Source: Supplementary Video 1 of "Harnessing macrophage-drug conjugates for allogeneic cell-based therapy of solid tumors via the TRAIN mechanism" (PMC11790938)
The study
The authors load macrophages with human heavy chain ferritin (HFt), an iron-binding protein that forms a hollow cage and can carry anticancer drugs. They study how macrophages take up ferritin, how loaded macrophages behave with tumour cells, and whether they could serve as drug carriers.

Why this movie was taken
It is part of the first description of live co-cultures of loaded macrophages and cancer cells. Mouse bone marrow-derived macrophages (BMDM) were loaded with HFt labelled with FITC (green, reports the ferritin). They are filmed with EMT6 mouse mammary cancer cells labelled with red CellTrace dye (red, marks the cancer cells). Green and red signal in the same place appears yellow or orange. Time-lapse confocal microscopy, one merged panel; no drug is mentioned for this movie. The printed clock (HH:MM:SS.fff) runs from 0 to 15 min; about 301 distinct images suggest roughly 3 s between images (calculated, not stated). Scale bar 5 µm. Whether images are single planes or projections is not stated.

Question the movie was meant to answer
When ferritin-loaded macrophages and cancer cells are together, where is the green ferritin signal over 15 min, and does its distribution change?

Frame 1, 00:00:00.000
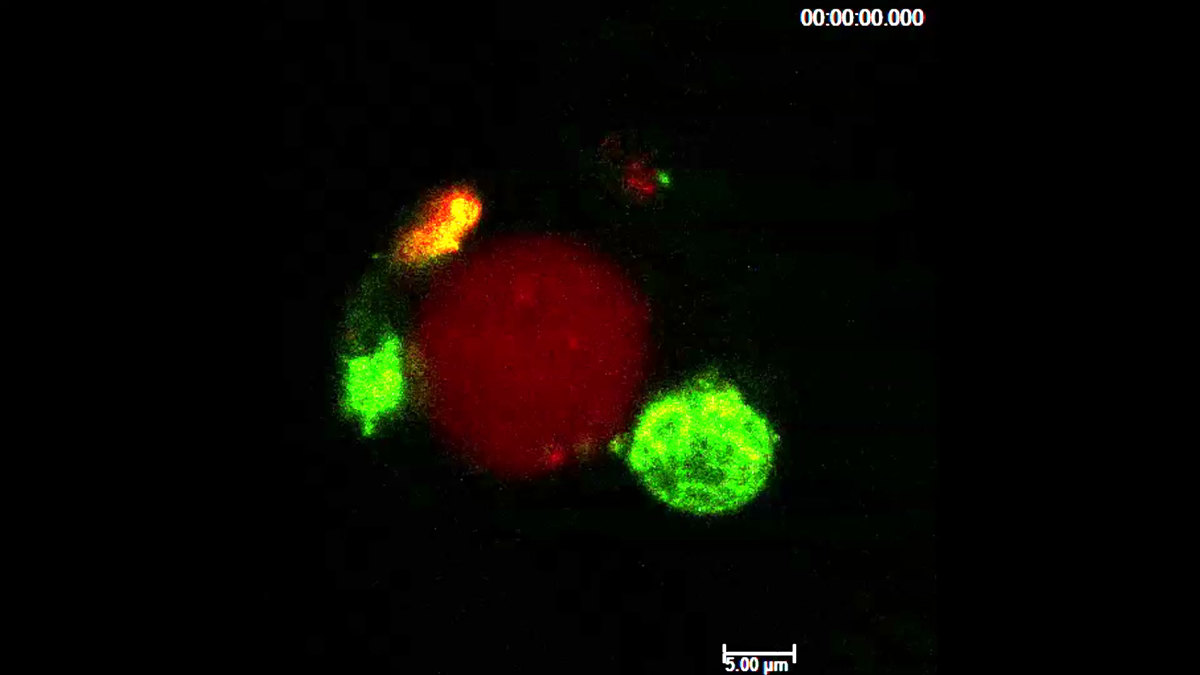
Two cell types share this co-culture: an EMT6 mammary cancer cell, its proteins covalently tagged by CellTrace, and bone marrow-derived macrophages carrying FITC-labelled heavy chain ferritin. In other work, cells take up this iron-storage cage through receptors such as transferrin receptor 1 and sort it through endosomes toward lysosomes, though some may be recycled or secreted. The experiment asks whether the cargo stays in the macrophage or reaches its tumour neighbour, by secretion, vesicles or direct contact.

At the start, ferritin is concentrated in the macrophage. The rounded cell, about 10 µm across, is brightly loaded around dimmer, ring-bounded regions that are probably vacuoles or the nucleus, and small ferritin-positive protrusions or vesicles lie on its side facing the cancer cell. The EMT6 cell, about 16 µm wide and round, holds diffuse CellTrace with little detectable ferritin inside; only faint mixed signal lies along its edge. On its far side, a compact ferritin-rich body could be part of a second macrophage or a fragment. A separate elongated body carries both labels, so the two materials already coincide there, perhaps as tumour material engulfed by a macrophage or as a dying fragment that took up ferritin. One frame cannot show which way material moved.

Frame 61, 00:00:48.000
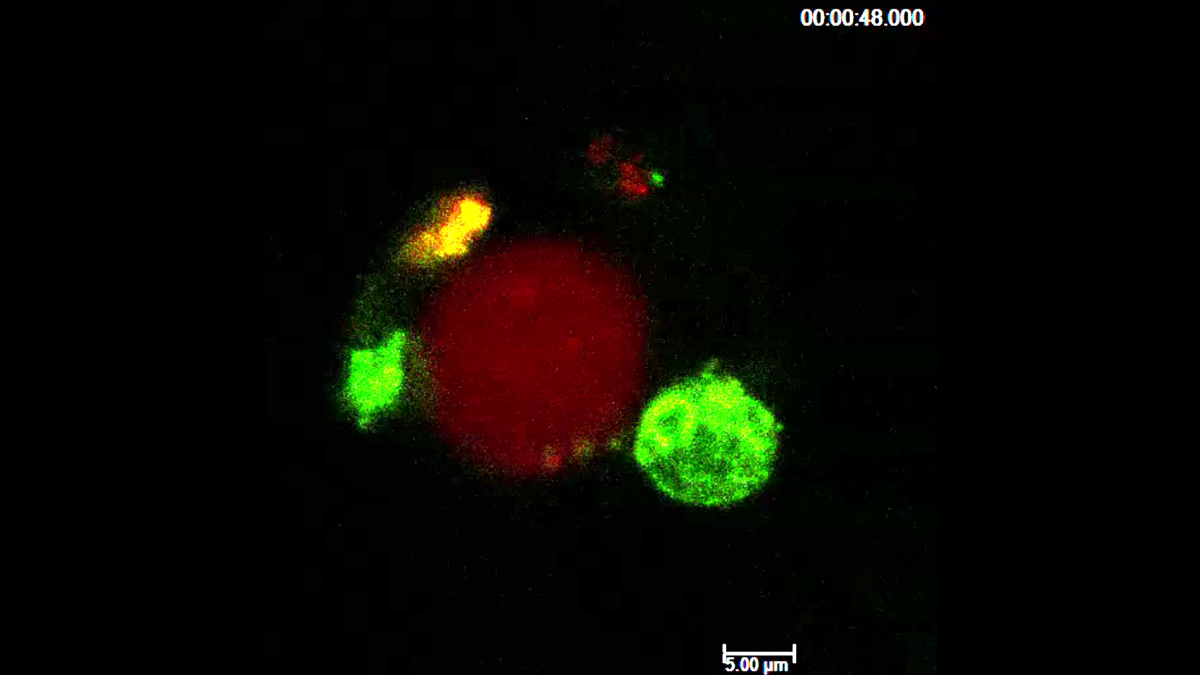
Ferritin stays almost entirely in the macrophages over these 48 s, and the EMT6 interior shows no detectable gain, so no bulk transfer is under way. The activity is at the cell border. The macrophage slides about 0.6 µm, mostly along the tumour border, and the distance between the two cells does not change. The small ferritin-positive body beside it holds its place. It now looks more like a separate vesicle, or a protrusion whose thin neck is unresolved. Next to it, two spots along the EMT6 margin show mixed signal more clearly, perhaps vesicles carrying ferritin at the tumour surface, though a slight focus change could also reveal them.

The double-labelled body shifts steadily toward ferritin signal relative to CellTrace, while the macrophage's own ferritin signal slips slightly. It may be gaining ferritin or rearranging its contents. Because FITC is quenched by acid, a rise in pH could also brighten it without any transfer, and a change in focal plane remains possible. The ringed compartment in the macrophage persists, consistent with a ferritin-lined vacuole.

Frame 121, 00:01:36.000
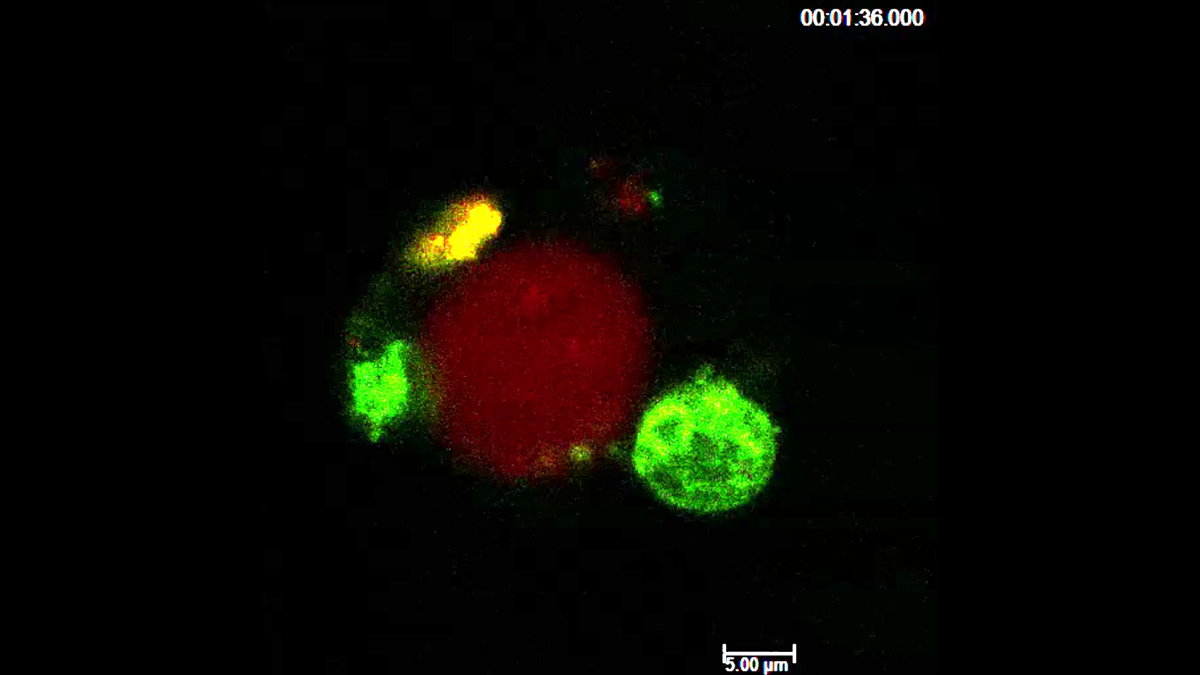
The macrophages still hold nearly all the ferritin, and the EMT6 interior shows no clear gain. The double-labelled body shifts further toward ferritin signal, and its tip moves nearly 1 µm along the tumour cell, more than the slight drift of the large cells. A faint ferritin-positive arc persists between this body and the compact ferritin-rich one. I earlier treated them as separate, but they may be compartments of one thin macrophage curved around the EMT6 cell. The double-labelled body could then be a phagosome holding tumour material and gaining ferritin by vesicle fusion, though reduced acid quenching would look similar.

At the other border, one mixed spot on the EMT6 margin becomes more ferritin-rich while its neighbour fades, but uptake is not shown. The rounded macrophage's dim interior regions sharpen, perhaps vacuoles rearranging. Nearby tumour-labelled fragments fade late in the interval, so a focus change could contribute to these differences.

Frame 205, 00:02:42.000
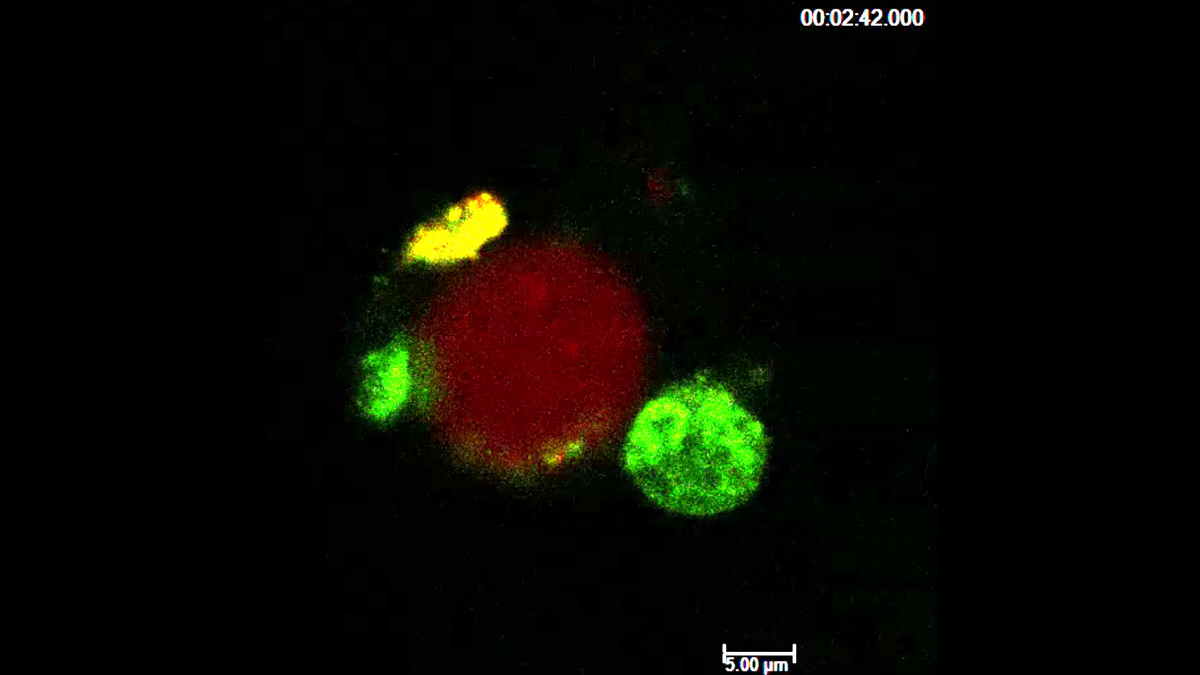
The rounded macrophage closes in on the EMT6 cell: its near edge advances about 0.4 µm while the tumour cell moves much less. The small ferritin-positive body between them can no longer be distinguished. It may have been drawn back into the macrophage, pressed against the border or left the focal plane, so its disappearance does not show delivery.

Ferritin signal also grows along the EMT6 margin. The two mixed spots persist; the one I described as fading has returned, so that loss was probably flicker, and both end the interval brighter. A faint, diffuse mixed band spreads along the margin on either side of them. Vesicles or macrophage processes at the tumour surface would fit, as would peripheral tumour endosomes coming into focus, but the EMT6 interior still shows no clear ferritin gain.

The double-labelled body now carries strong mixed signal along almost its whole length, consistent with continued mixing or reduced acid quenching. The compact ferritin body shrinks and loses its projections, perhaps by retraction. However, the arc and nearby fragments also dim, so focal drift is a strong alternative. The macrophage's ringed vacuole stays intact and most cargo remains, but its total ferritin signal has slipped by at least a sixth since the start, smoothly, as bleaching or slow release would do.

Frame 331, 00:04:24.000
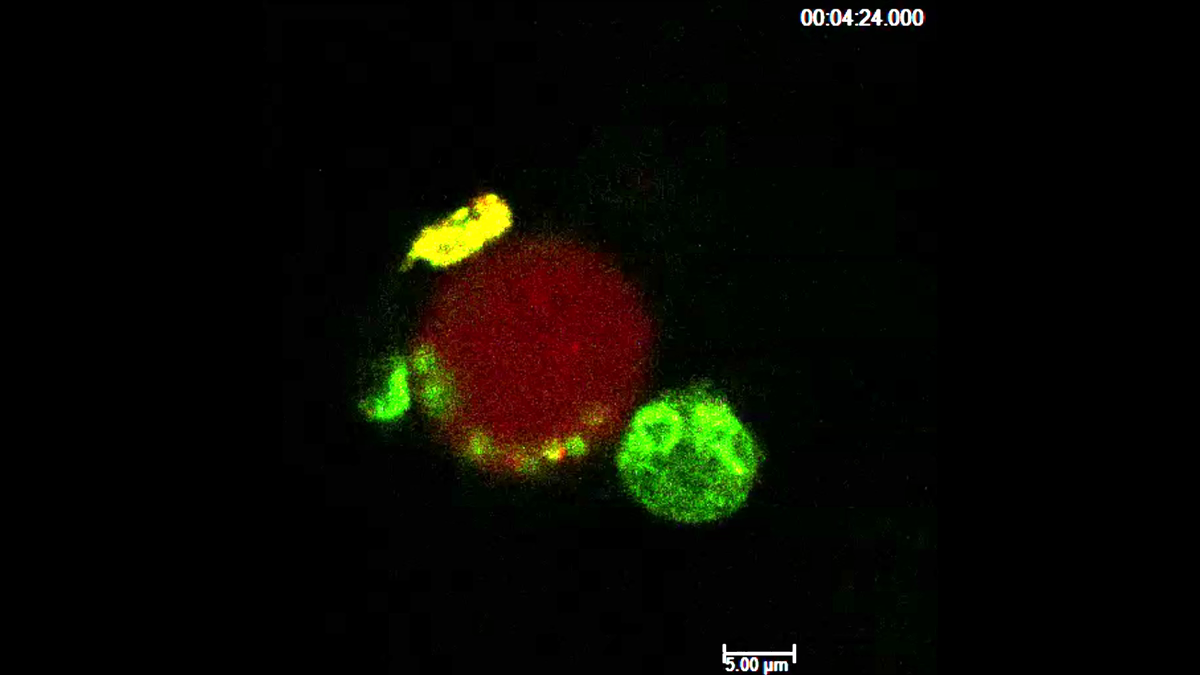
Ferritin now appears in more places along the EMT6 periphery, although the macrophages still hold most of it and the central tumour cell shows no clear gain. Beside the compact ferritin-rich body, a diffuse mixed band resolves into separate spots just within the tumour outline, mostly late in the interval. More spots emerge along the margin facing the rounded macrophage, and one original spot persists against a CellTrace-rich point. These could be peripheral tumour endosomes that took up ferritin, or macrophage vesicles or processes lying against the surface.

The compact body thins to a crescent as the adjacent spots sharpen. This could be handover of cargo, but the band was already there, and focal drift could both reveal the spots and shrink the body.

The rounded macrophage moves about 0.7 µm, mostly along the tumour border, and its near edge gains only 0.1–0.2 µm on the tumour cell, which now lies almost against it. Its ferritin-lined ring sharpens, and ferritin-rich compartments now cluster around a dimmer, smoother region, probably the nucleus. The double-labelled body stays largely stable, so its earlier rapid change has slowed.

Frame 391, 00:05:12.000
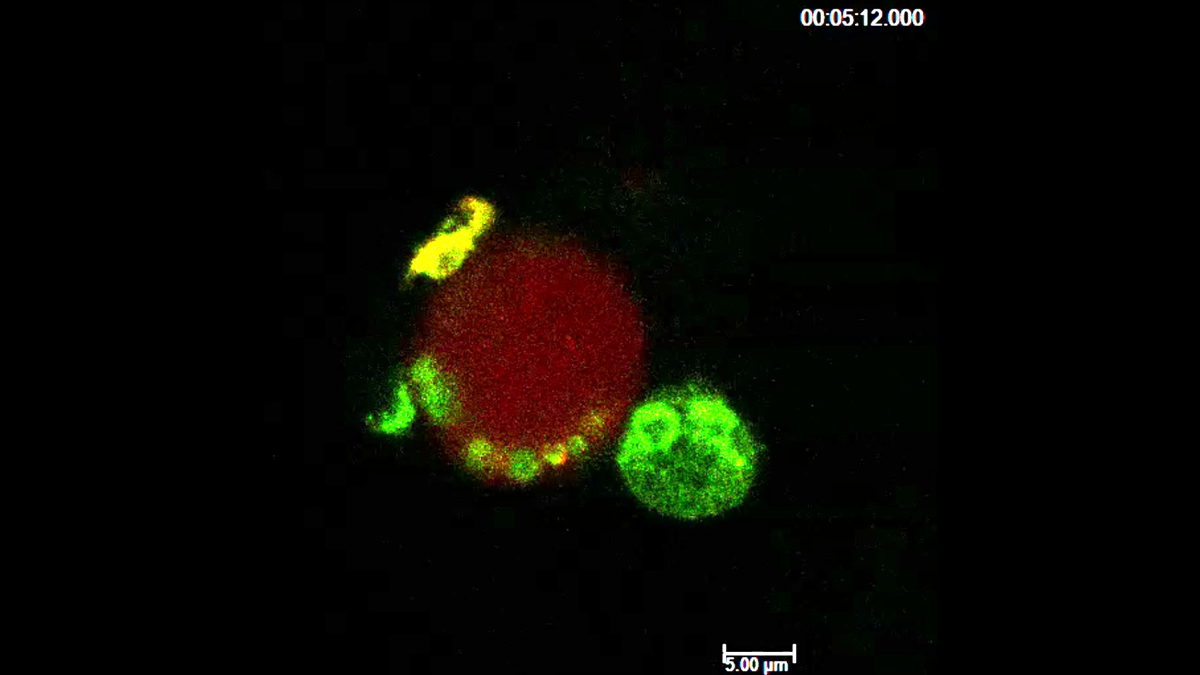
The EMT6 margin now carries a chain of discrete ferritin-positive compartments, while its central cytoplasm stays without clear ferritin gain. The most telling change is a faint patch between two earlier spots, which gradually becomes a rounded compartment about 2 µm wide. The paired spots beside the compact body also strengthen. Ferritin could be accumulating in peripheral tumour endosomes, but structures rising into focus would look similar.

The paired spots shift by only about a third of a micrometre, and the rounded macrophage by about as little the other way. The two do not move together, which is weak evidence against the spots being processes of that macrophage; vesicles inside or attached to the EMT6 cell, or a second, thin macrophage wrapped around it, remain possible.

The double-labelled body narrows at one end into a hook around a dark gap, so it is no longer stable; a macrophage remodelling its edge or a change of section could explain this. The compact body stays pressed near the paired spots. The rounded macrophage keeps its ringed vacuole and is still the brightest cell, but its ferritin signal has fallen by about a quarter since the start. The decline is smooth rather than stepwise, so bleaching or slow release fits better than a sudden unloading.

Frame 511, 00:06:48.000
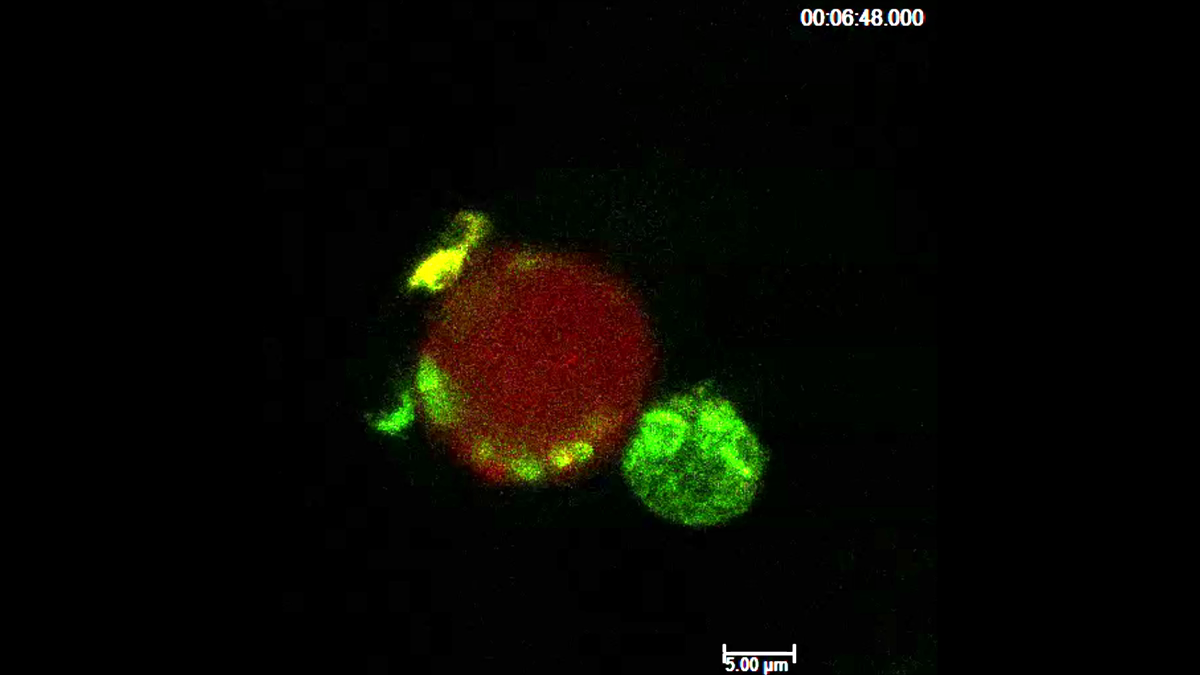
Ferritin-positive compartments now occupy another part of the EMT6 periphery, and a faint ferritin-channel signal begins to build in the cell's interior. A faint patch emerges about 30 s in, just inside the margin near the double-labelled body, and persists; a diffuse zone spreads beside it, and even the centre roughly doubles its very low signal while CellTrace there stays steady. Peripheral tumour endosomes, with some ferritin or dye reaching the cytoplasm, could explain this, though the macrophage material outside thins at the same time: the compact body shrinks and the double-labelled hook fades. Focal drift could both reveal the patch and hide that material, so handover is unproven.

The chain of compartments facing the macrophage stops brightening overall, and its members change unevenly. Beside the compact body, the pair becomes one elongated patch, perhaps by fusion or overlap. The two original spots press together, and the brightest one's CellTrace-rich edge weakens, while the rounded compartment and the spot nearest the macrophage become more diffuse. Most shift up to about half a micrometre, but the rounded macrophage moves the same way by a similar amount, so this motion does not show which cell they belong to.

The macrophage is still heavily loaded. Its ringed vacuole looks less hollow, perhaps from remodelling or a different section.

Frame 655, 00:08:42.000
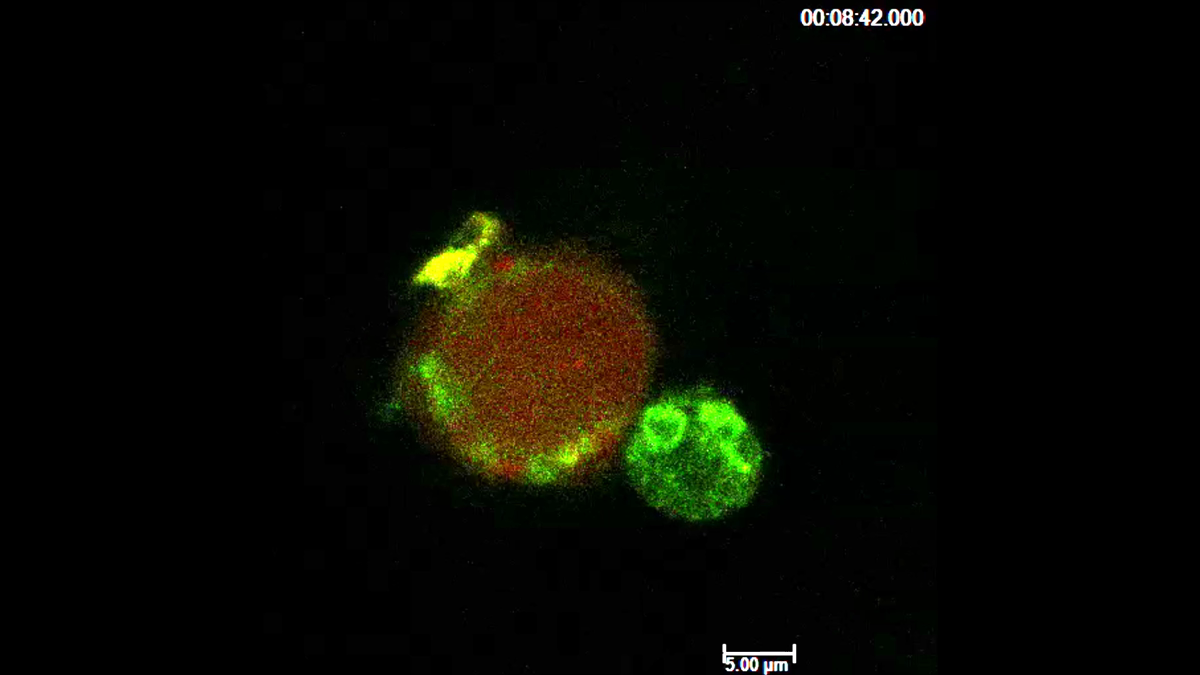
The EMT6 cell's faint interior ferritin-channel signal becomes strong throughout the cell, rising about fourfold over this interval and fastest between about 07:50 and 08:30. It climbs almost together everywhere, rather than as a front from one contact, but stays brightest on the side lined by the peripheral compartments. The surroundings stay dark, so a general brightness change is unlikely, and CellTrace in the interior holds steady, so the shift is a real gain in the ferritin channel. FITC-ferritin, or dye released by its breakdown, may be reaching the cytosol, and leaving an acidic compartment would itself brighten FITC; rising autofluorescence remains possible. The rounded macrophage loses only about 6% of its signal meanwhile, far less than the tumour cell gains, so no matching unloading is seen in this view.

The tumour cell's margin softens and extends nearly 1 µm on the side facing the compact body. Swelling with a leakier membrane could explain both this and dye entry, but a focal shift could blur the edge. The peripheral compartments become more diffuse yet persist, so they have not simply emptied. The compact body nearly disappears after 08:00, without visible transfer.

The rounded macrophage's ring looks hollow again, so its earlier filling was probably a section change. Its dim region darkens while ferritin-rich compartments stay bright, showing substantial retained cargo.

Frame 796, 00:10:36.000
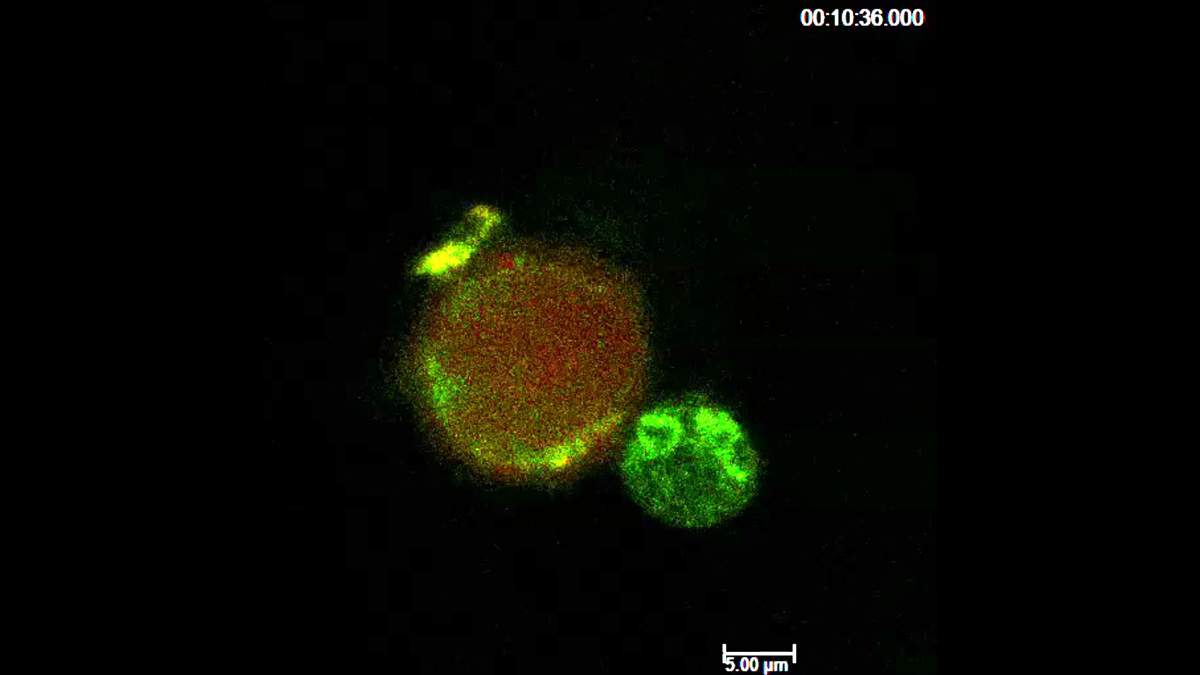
The EMT6 cell keeps its cell-wide ferritin-channel signal, now slightly stronger toward the side away from the rounded macrophage, so the earlier rise was not flicker. The climb has slowed sharply. Ferritin signal also traces a thin rim inside much of the tumour margin, around a smoother interior where it is weaker relative to CellTrace. That interior may be a large nucleus, with ferritin or freed FITC mostly in the surrounding cytoplasm. CellTrace in the cell stays almost level, so fading of that dye does not explain the change.

The compartments facing the macrophage stay distinct until about 10:18, then blend into a nearly continuous arc, perhaps by clustering or endosome fusion, or through blur. The patch on the far side weakens. The tumour cell does not enlarge further, which weakens my swelling idea.

The compact body briefly reappears around 09:18–09:39 before fading, so its earlier near-loss was partly focal. The double-labelled body thins, while its hook dims and returns. The rounded macrophage shifts about half a micrometre but keeps its ringed vacuole and bright cargo, giving no sign of wholesale unloading.

